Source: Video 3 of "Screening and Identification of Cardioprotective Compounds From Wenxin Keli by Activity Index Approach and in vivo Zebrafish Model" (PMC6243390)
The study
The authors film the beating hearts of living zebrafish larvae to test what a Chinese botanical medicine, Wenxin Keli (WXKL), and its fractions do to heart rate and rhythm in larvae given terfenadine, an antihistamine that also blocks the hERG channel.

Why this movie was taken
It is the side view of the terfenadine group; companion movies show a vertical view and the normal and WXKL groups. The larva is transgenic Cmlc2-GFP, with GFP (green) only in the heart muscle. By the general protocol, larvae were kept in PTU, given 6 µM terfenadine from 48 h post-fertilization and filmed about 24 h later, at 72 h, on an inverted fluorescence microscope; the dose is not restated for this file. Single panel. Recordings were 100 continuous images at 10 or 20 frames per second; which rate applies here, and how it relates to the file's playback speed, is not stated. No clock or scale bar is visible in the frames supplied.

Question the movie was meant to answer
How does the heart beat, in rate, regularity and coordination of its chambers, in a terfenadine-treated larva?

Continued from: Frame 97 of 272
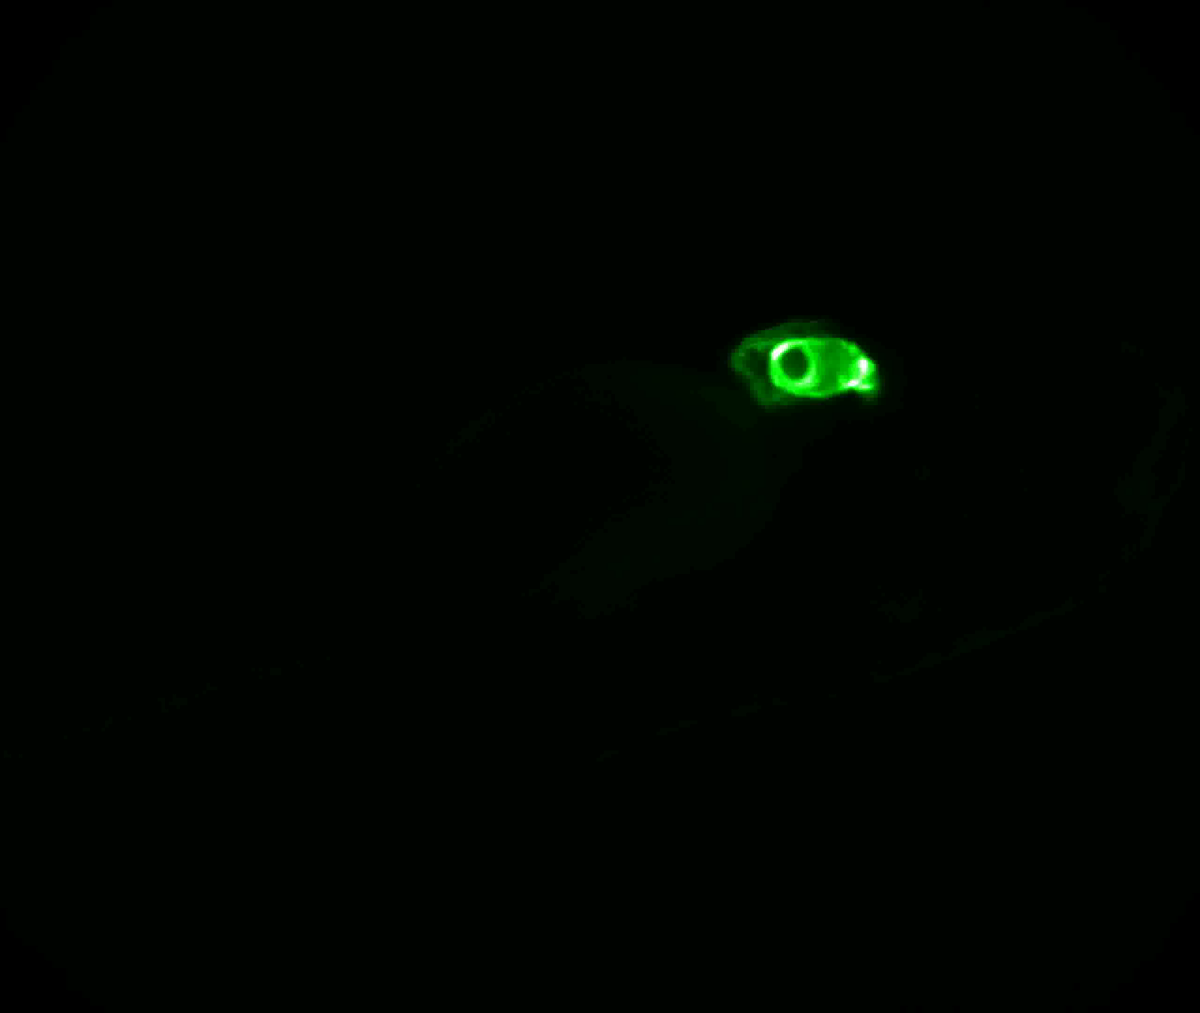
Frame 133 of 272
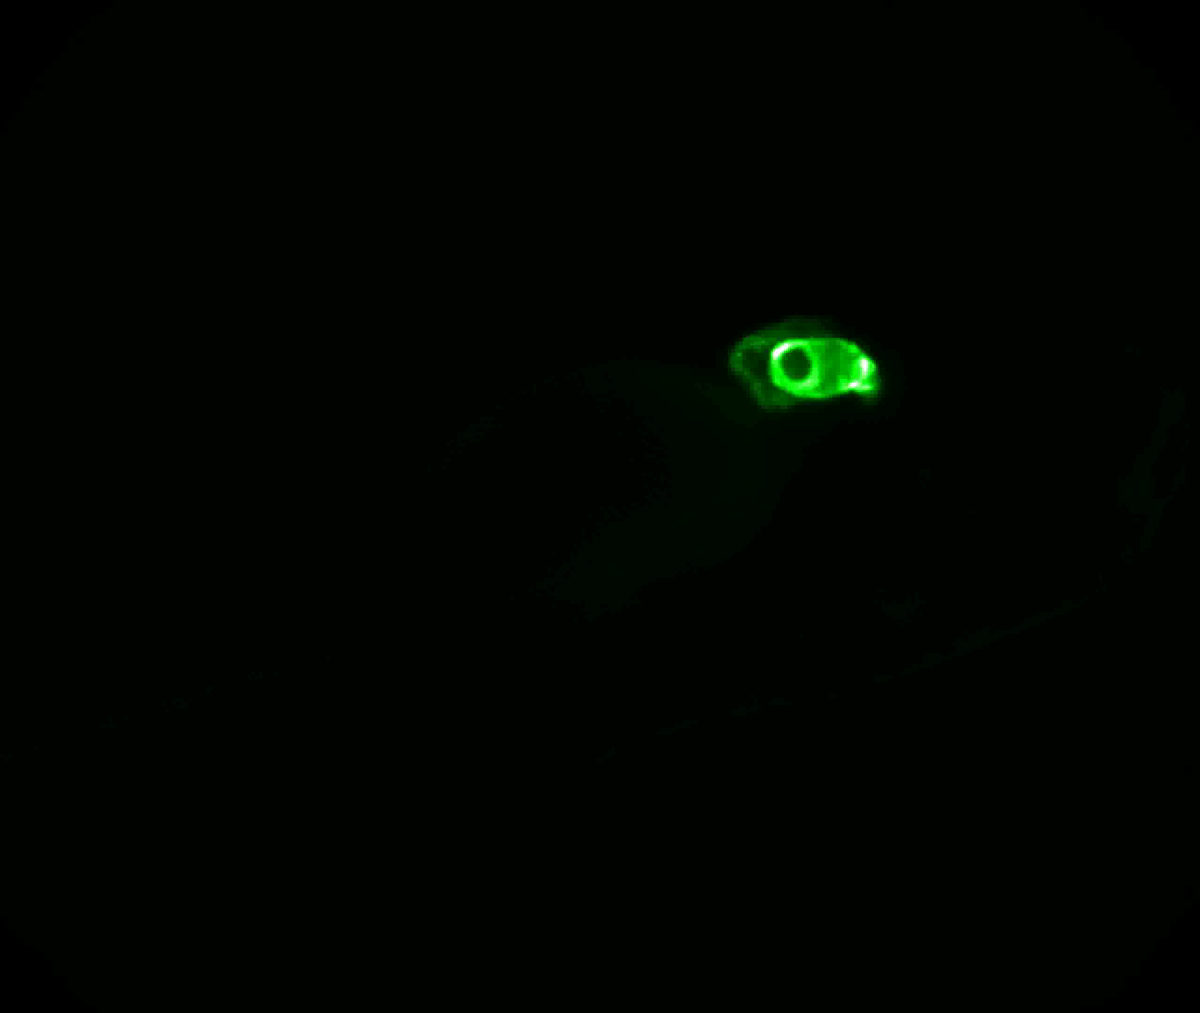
The atrium refills, contracts strongly once more, and refills again, while the ventricle stays small and unresponsive. From frame 97 to about 109 the atrium's free tip moves out and its cavity clears. The ventricle meanwhile loosens slightly: its middle dims a little and its height recovers to about the value it had before the last conducted beat, which suggests slow partial relaxation.

At frames 117–118 the atrium contracts: the free tip pulls in and the underside lifts as deeply as at 51. The ring's opening begins to narrow about one image earlier. The atrium then re-expands through the current frame. The ventricle neither distends nor squeezes.

The atrial beats at 81, 95 and 117 therefore repeat the spacing of those at 15, 29 and 51, with only the first of each three filling the ventricle. This supports 3:1 atrioventricular block over simple 2:1 block. In other terfenadine-treated larvae the ventricle stayed contracted during missed beats, read as a prolonged refractory plateau [PMC8533351]; failed conduction at the canal would look similar here.

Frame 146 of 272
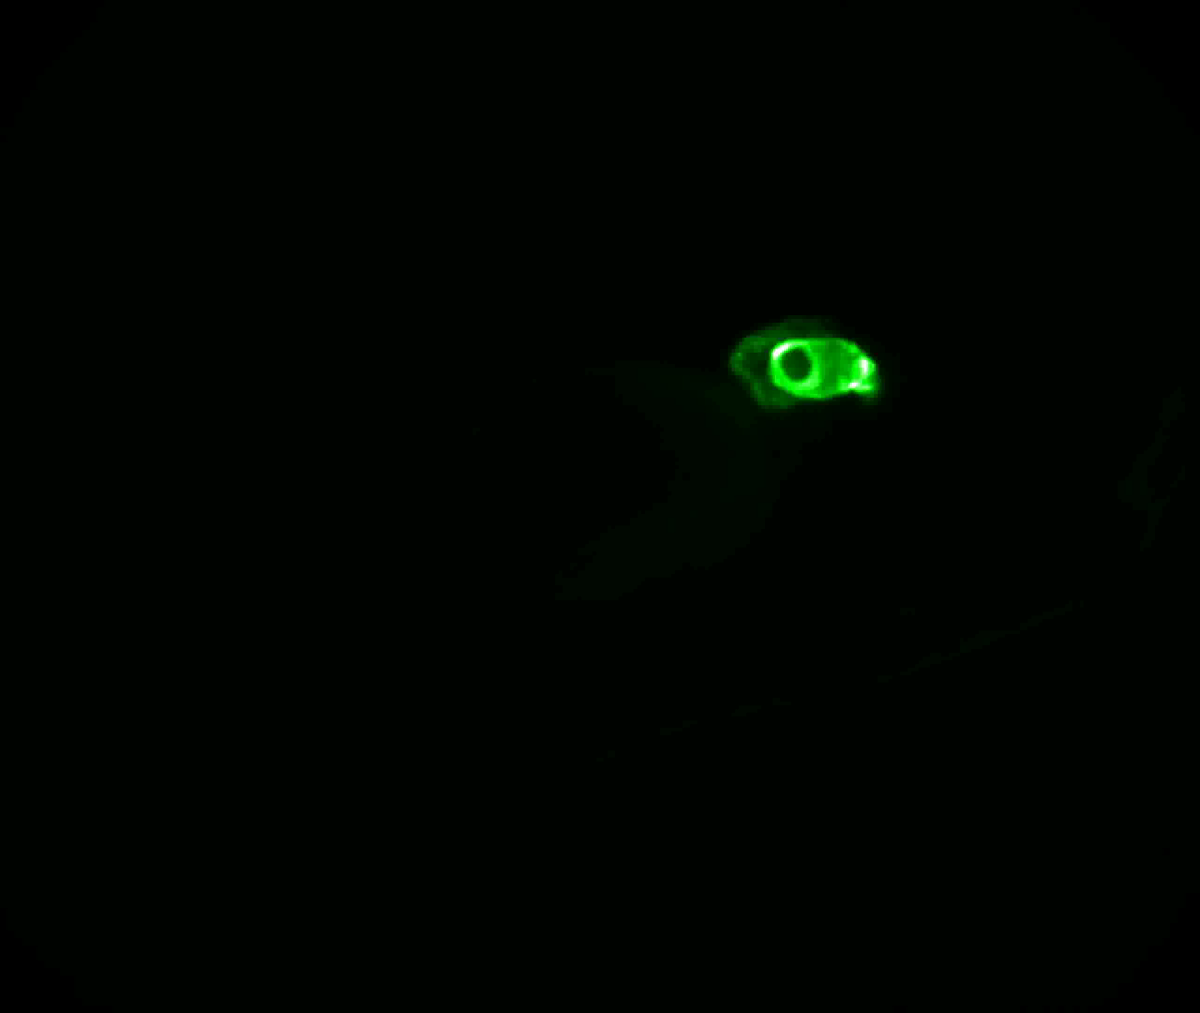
Neither chamber visibly moves over this interval: the atrium stays filled with its cavity clear, and the ventricle keeps the same length, height and outflow-end shape. This is a real pause of the heart. Similar still periods preceded the conducted beats at 15 and 81, and new captured images keep arriving at the same pace, so an atrial beat, which leaves several images of refilling, should not have slipped through.

Because the atrium itself is quiet, the pause arises upstream of the atrioventricular canal: the pacemaker fires late, or its impulse fails to leave the inflow region. Slowing of the heart is reported with hERG blockers in other zebrafish work [PMC7844309]. Atrial timing is therefore uneven within each cycle, with two closer-spaced intervals and then this long one.

For the ventricle, the pause adds recovery time after two unanswered atrial impulses. If prolonged refractoriness causes the block, the next atrial beat should be accepted.

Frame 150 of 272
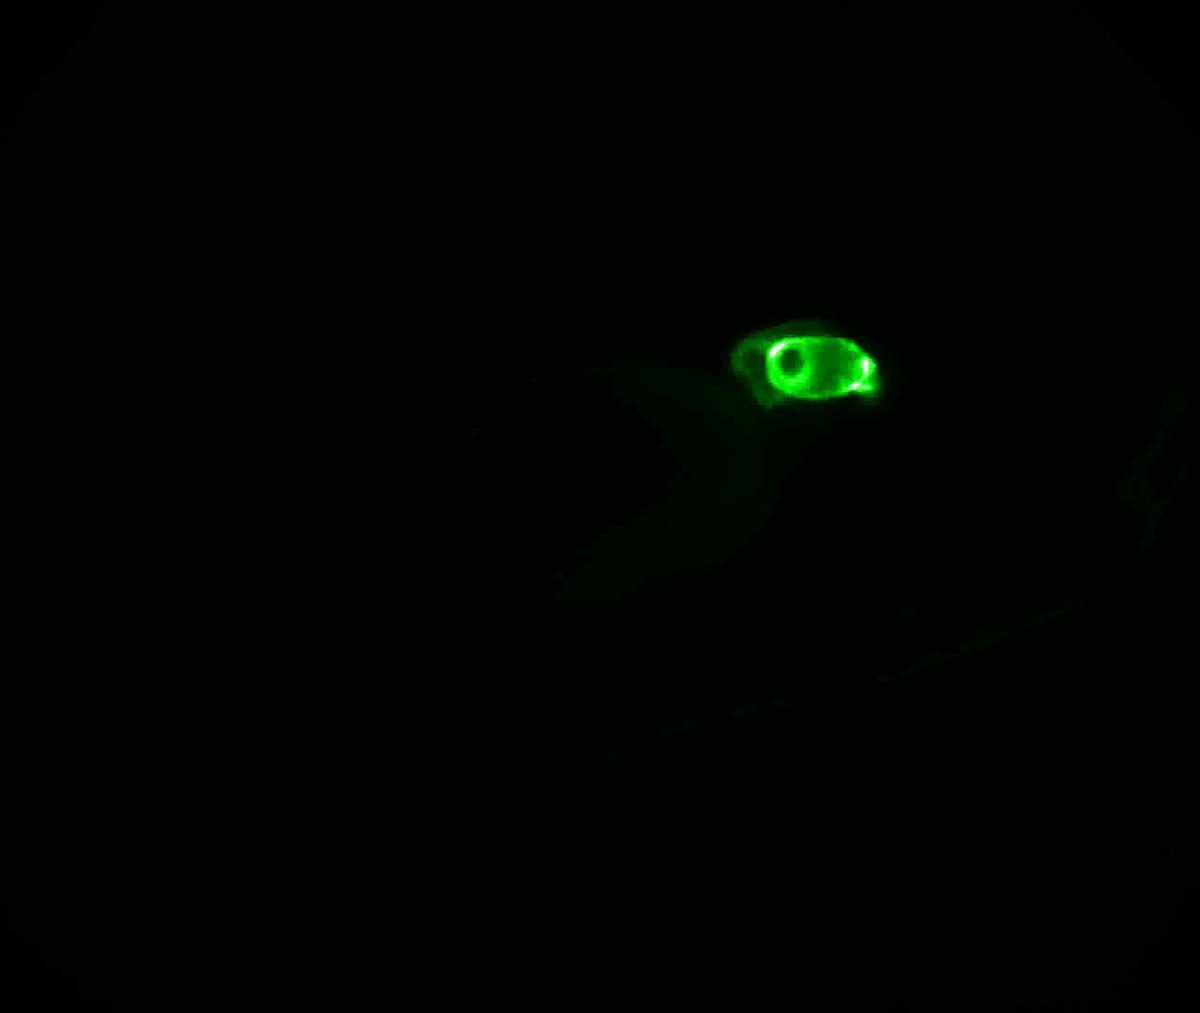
The atrium has fired again after the long pause, and this time the ventricle fills. The atrium's free tip, roof and underside draw in by frame 147 and hold through 149. The tip then moves back out and its cavity clears by the current frame, while the roof stays partly drawn in, so relaxation is incomplete.

Meanwhile the ventricle lengthens by about 4%, its middle dims by roughly a fifth and widens, its upper wall moves out and the bright outflow end stretches into a thinner rim, as expected when atrial blood distends the muscle. This repeats the atrial beats at 15 and 81, the only earlier ones that filled the ventricle, and each came after the longest atrial pause. Recovery of ventricular muscle during that pause is a natural explanation.

The ring's opening nearly halves as the ventricle enlarges, so it is probably not the main lumen. It could be the atrioventricular opening seen end-on, narrowing after the atrial beat, or a fold. Whether ejection follows remains the test of conduction.

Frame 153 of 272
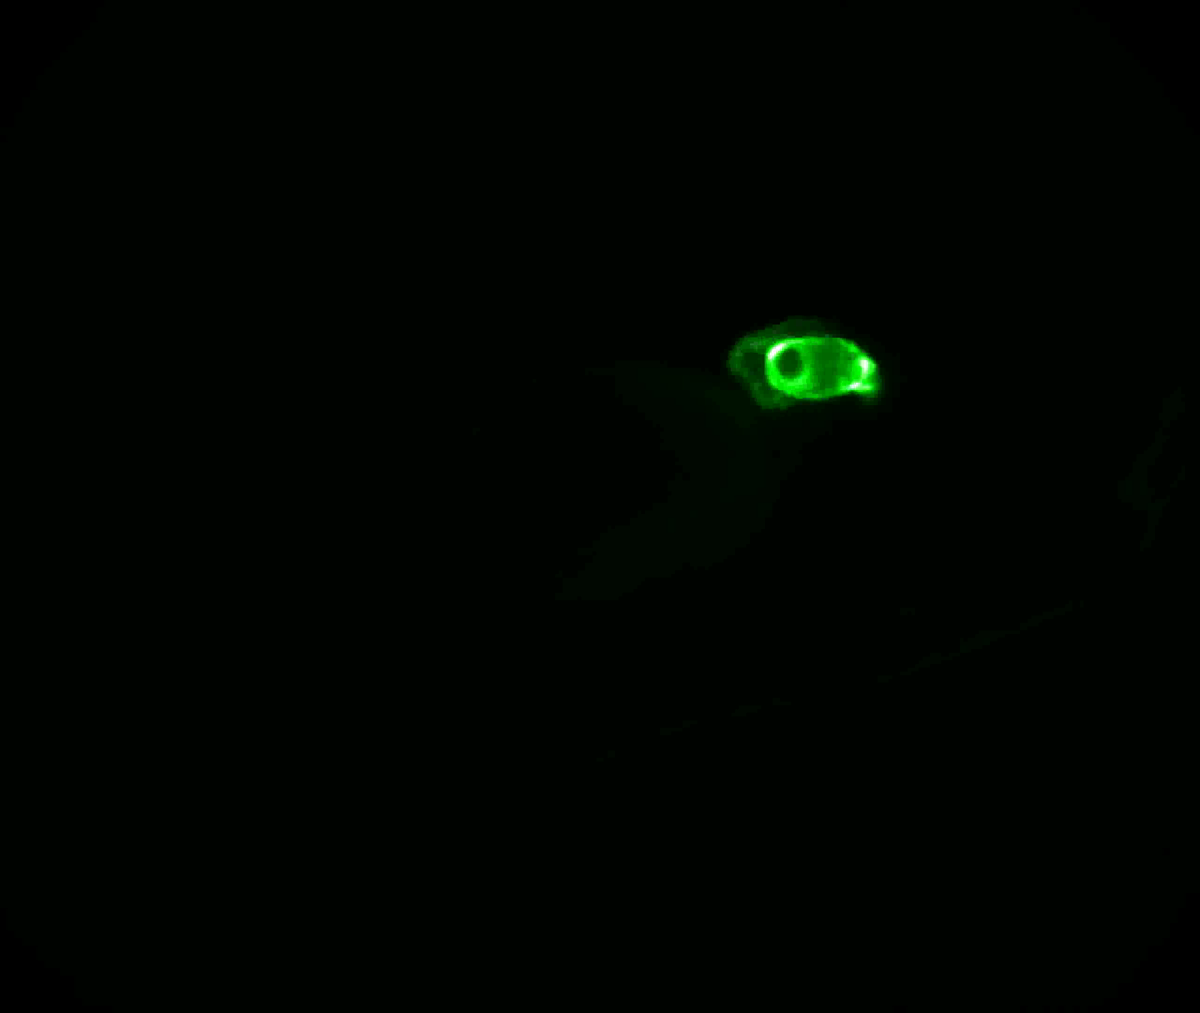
The atrium is refilling, and the ventricle may be starting a shallow contraction. The atrium's free tip, roof and underside now all move outward and its cavity enlarges, so the relaxation that was incomplete at frame 150 has spread around the visible chamber as venous blood stretches the muscle.

The ventricle's stretched middle brightens slightly, and the muscle at its outflow end thickens inward. Shortening myocytes would do this, and the timing, just after atrial emptying, fits a conducted beat. The chamber is still as long as at its fullest and its height falls only a little, however, so elastic recoil after filling is also possible and ejection is not shown.

The ring's opening widens clearly again as its lower rim thins, enlarging as the atrium refills. If it is the atrioventricular opening, this would fit a canal relaxing after the atrial beat, but a fold or tilt remains possible.

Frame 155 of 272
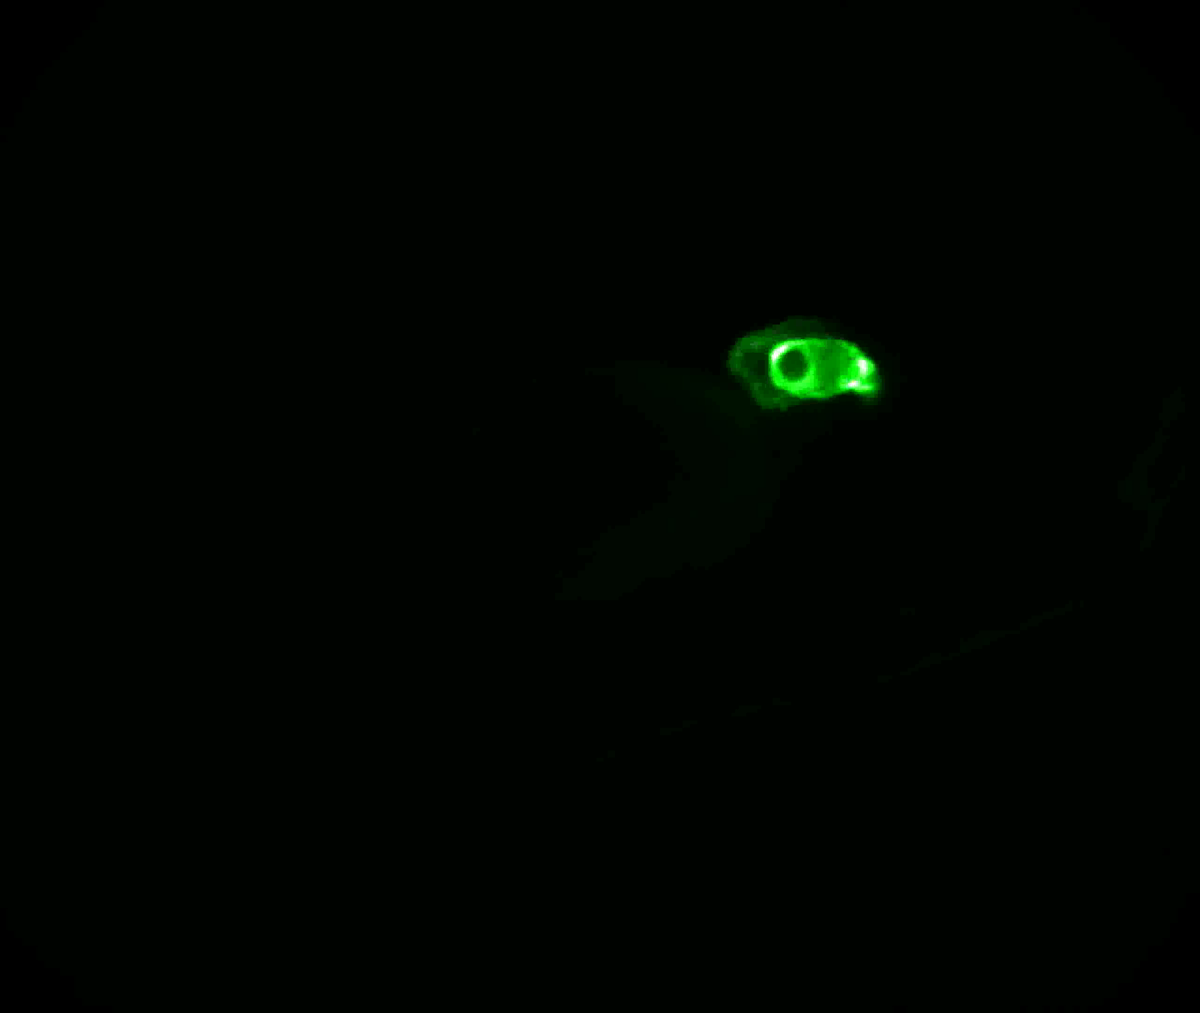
The ventricle is now contracting, so the last atrial impulse was very probably conducted. Its atrial-side wall draws toward the outflow end, its upper wall sinks and its underside rises slightly, so the outline shortens by roughly 4% in both length and height in one captured step. The stretched middle narrows and brightens while muscle at the outflow end bunches inward, as expected when shortening myocytes pack more label into each area. Recoil after filling could add to this, but the abrupt shrinkage along several walls favours an active, still shallow beat; ejected blood is unlabelled and cannot be seen.

The atrium's outer wall stays still and filled, giving the normal alternation of chambers. The squeeze comes about three captured images after the atrial contraction began, the same delay as in the beats at 15–23 and 81–89, so conduction, when it succeeds, is consistent. One conducted beat does not exclude block of the impulses that follow.

The ring's opening widens a little further as the ventricle shrinks, again showing that it does not report ejection. A fold or tilted wall could do this, or atrioventricular muscle relaxing while unlabelled valve cushions close.

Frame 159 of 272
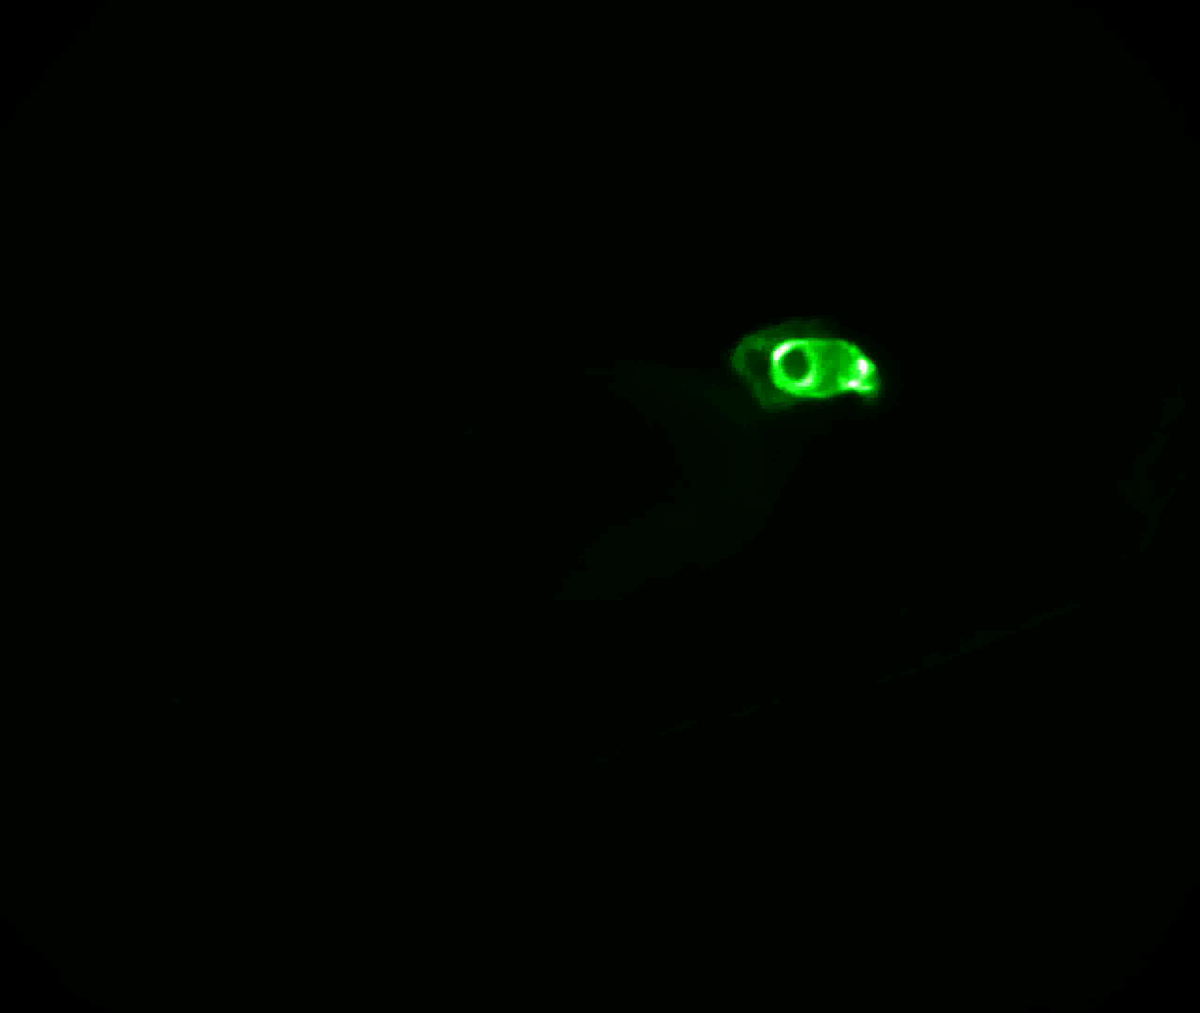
The atrium is contracting again before the ventricle has visibly refilled. Its free tip draws toward the ventricle and part of its roof recedes, mostly in one step at frame 158. The ventricle neither widens nor dims as it did after the previous atrial beat: its atrial-side edge sinks in slightly, bringing it to its shortest length, while its middle and outflow end stay bright and bunched. It is still contracted, so the atrium would be pushing against a stiff chamber.

This is the third time that a filling atrial beat has been followed, 11 to 14 frames later, by a second one that meets a contracted ventricle, as at 29 and 95. If delayed repolarization prolongs contraction, this early impulse would reach refractory muscle. The repeated early timing, just after each ventricular squeeze, also suggests that the impulse might return from ventricle to atrium, but the direction of spread cannot be seen here.

The ring's opening narrows by roughly a tenth and its lower rim brightens without ventricular enlargement. A contracting atrioventricular muscle ring therefore becomes more plausible again than I judged at 155, though tilt remains possible.

